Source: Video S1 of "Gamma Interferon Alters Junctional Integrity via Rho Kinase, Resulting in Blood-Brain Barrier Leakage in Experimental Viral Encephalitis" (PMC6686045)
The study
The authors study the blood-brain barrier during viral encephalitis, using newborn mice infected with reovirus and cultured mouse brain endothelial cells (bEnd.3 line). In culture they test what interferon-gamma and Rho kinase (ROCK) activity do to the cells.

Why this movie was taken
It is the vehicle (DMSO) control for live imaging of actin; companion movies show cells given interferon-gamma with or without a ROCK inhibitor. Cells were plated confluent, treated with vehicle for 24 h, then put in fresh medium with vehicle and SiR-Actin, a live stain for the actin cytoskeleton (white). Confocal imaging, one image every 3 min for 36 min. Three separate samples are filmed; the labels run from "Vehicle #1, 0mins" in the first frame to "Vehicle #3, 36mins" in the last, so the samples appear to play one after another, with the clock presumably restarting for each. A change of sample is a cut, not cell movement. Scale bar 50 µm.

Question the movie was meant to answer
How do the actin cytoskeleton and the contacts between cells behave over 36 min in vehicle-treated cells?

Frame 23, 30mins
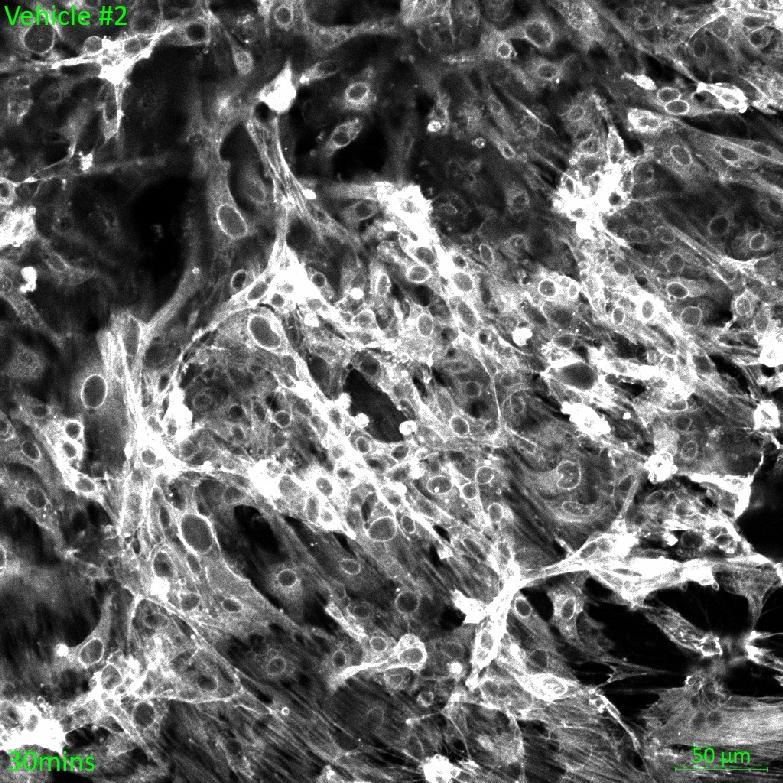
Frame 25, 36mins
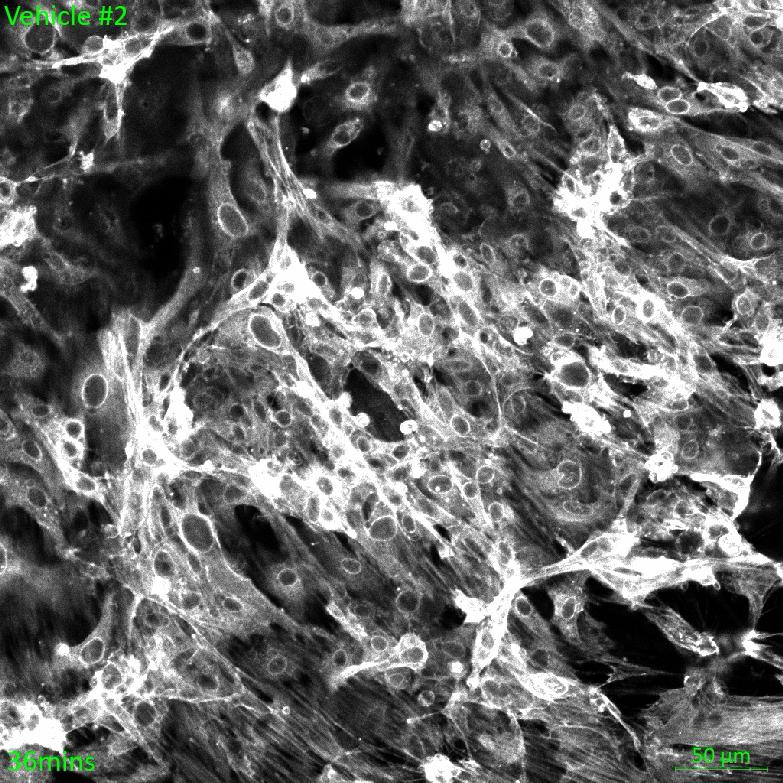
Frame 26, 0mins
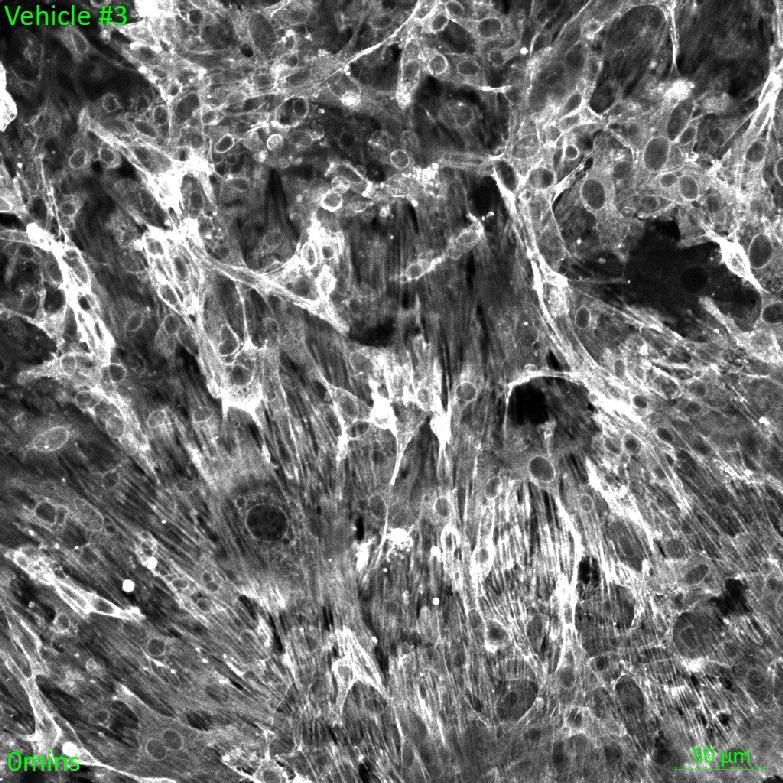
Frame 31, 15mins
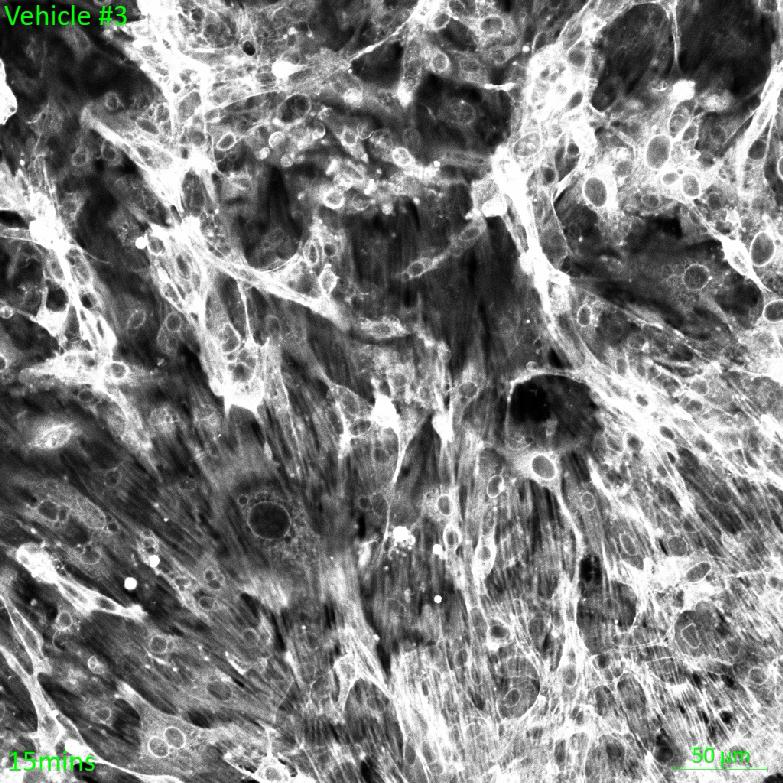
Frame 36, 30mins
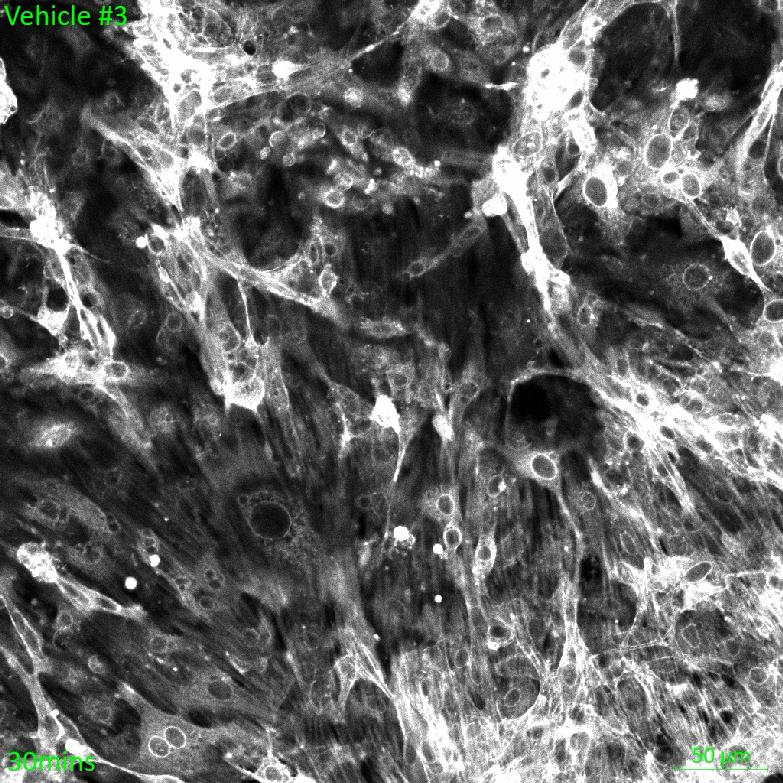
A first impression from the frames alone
Apparent holes gain stain within 6-9 min and turn out to be cells, so some dark patches may be cells that exclude the dye. At 0 min a near-black lens sits at the cable's tip. By 3 min a nucleus-like oval shows in it, and by 6 min it is a slender, stained, nucleated cell that keeps its place to 36 min. The large dark area at upper right also gains fibres and a nuclear rim over these minutes. The outlines barely move, which favours late staining over a neighbour crawling in. SiR probes are known to be pumped out by efflux transporters, and brain endothelial cells characteristically express P-glycoprotein. My inference is that cell-to-cell differences in efflux, or in time to load, create dark cells that look like barrier gaps. Differences between treatments could then partly reflect transporter activity.

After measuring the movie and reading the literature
Some "holes" are cells that stained late
In untreated brain endothelial cells given a live actin dye, a few dark patches that look like holes fill with stain within minutes and prove to be cells, and one of 11 patches that the authors outlined as cell-free at time zero is among them.

The tests that would name the cause (efflux inhibitor, membrane dye, z-stack, viability dye, phalloidin on the same field) do not exist for these movies. What follows is what is seen.

In vehicle sample 3, both named dark patches become stained cells within 6-9 minutes. The lens shows a nuclear outline at 3 min and is a slender, nucleated cell by 6 min that stays put to 36 min. The large dark area gains a nuclear rim and grainy perinuclear stain. Lens cytoplasm rises from 41 to 153 grey levels and the large cell from 22 to 86, while a real hole stays at 3-6, the field median goes from 101 to 114, and stained neighbours rise about 1.6-fold. The large cell was not truly a hole: its nucleus and faint body were already visible at 0 min.

Clean cases are few. Of 101 starting dark patches in vehicle, 18 filled by 12 min, but by eye 10 of these involve movement or contraction, 4 are nuclei of visible cells, and 4 are patches that fill in place. With the large cell, which that test missed, there are about five.

The simplest account is late loading. Dye came with the fresh medium, and no wash or verapamil is stated in the passages read. SiR-actin is known to load slowly, after a lag and unevenly between cells, and an efflux inhibitor helps it. Slow entry, a sudden permeability change, low F-actin and a change in cell height remain open; sharpness changed in two of three test regions.

The consequence for the paper is small. Of 11 "acellular" outlines I mapped from the 0 min vehicle panel of Fig 8A, one lies on a patch that becomes a nucleated, contracting cell and is not outlined at 9 min; the other ten stay dark. Movement into part of that patch is not excluded.

The first reader's further step, that treatment differences may reflect transporter activity, is not supported. Dark patches in IFN-gamma did not fill by 12 min (0 of 47), and the apparent difference from vehicle (p = 0.0008) fades to p = 0.056 for in-place patches and 0.31 for non-nuclear ones. The IFN-gamma movies are instead dominated by patches turning dark. Late loading would add false gaps to vehicle, so it works against the reported effect, and the quantified acellular area used phalloidin at 48 h.

The observation is real; late staining is the likely reading; the mechanism is untested, and the dye behaviour is of a known kind.

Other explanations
1. Focus or cell height: a cell in another layer comes into the plane (15%). For: nuclear rims sharpen; sharpness changes in two test regions. Against: nearby nuclei already in focus change much less; holes unchanged.
2. A neighbour crawls or contracts into a hole (lens 10-15%, large cell under 3%). For: 10 of 18 filled patches show movement or contraction. Against for these two: nucleus and cytoplasm brighten in place; no entering edge seen.
3. Membrane damage or a dying cell admitting dye (about 15%; higher for cells that contract). For: abrupt onset in sample 1 (14, 12, 17, 80, 136, 183) followed by contraction to near saturation. Against: lens and large cell stay spread to 36 min.
4. Display scaling or bleaching (under 3%): field median, holes and neighbours do not follow.

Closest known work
PMC12684325 (opened by passages), the nearest: SiR-actin needs verapamil for efficient labelling of U-2 OS, loads slowly after a lag, labels cells weakly and heterogeneously, and can cause blebbing. Same: uneven late loading by the same dye. Left as new: single endothelial cells seen switching from hole-like to stained, and 1 of 11 published "acellular" outlines falling on such a cell. It cites Gerasimaite 2020 on efflux of actin probes, which I searched for and could not find to open. PMC8303455 (opened by passages): slow tissue penetration of SiR-actin; verapamil offered as an uptake aid. PMC9466967 (abstract snippet only): P-gp manipulated in bEnd.3, not dye loading.

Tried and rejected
Frame repeats and drift (none repeated; shifts mostly under 2 px). A treatment difference in late loading: suggestive in the raw count, gone once movement and nuclei are removed. Efflux as driver of the IFN-gamma result: IFN-gamma movies are dominated by darkening patches (40, 43, 56 losses against 7, 24, 21 gains), and in the sample 2 field viewed at gain 3 the large holes stay black with bright debris inside. Limits: the patch test missed the large cell; at later time points IFN-gamma also has some filled patches (3 of 47 by 30 min); sorting of the 18 patches was by eye and unblinded. Searches on P-gp heterogeneity in bEnd.3 and on IFN-gamma and P-gp found nothing direct.

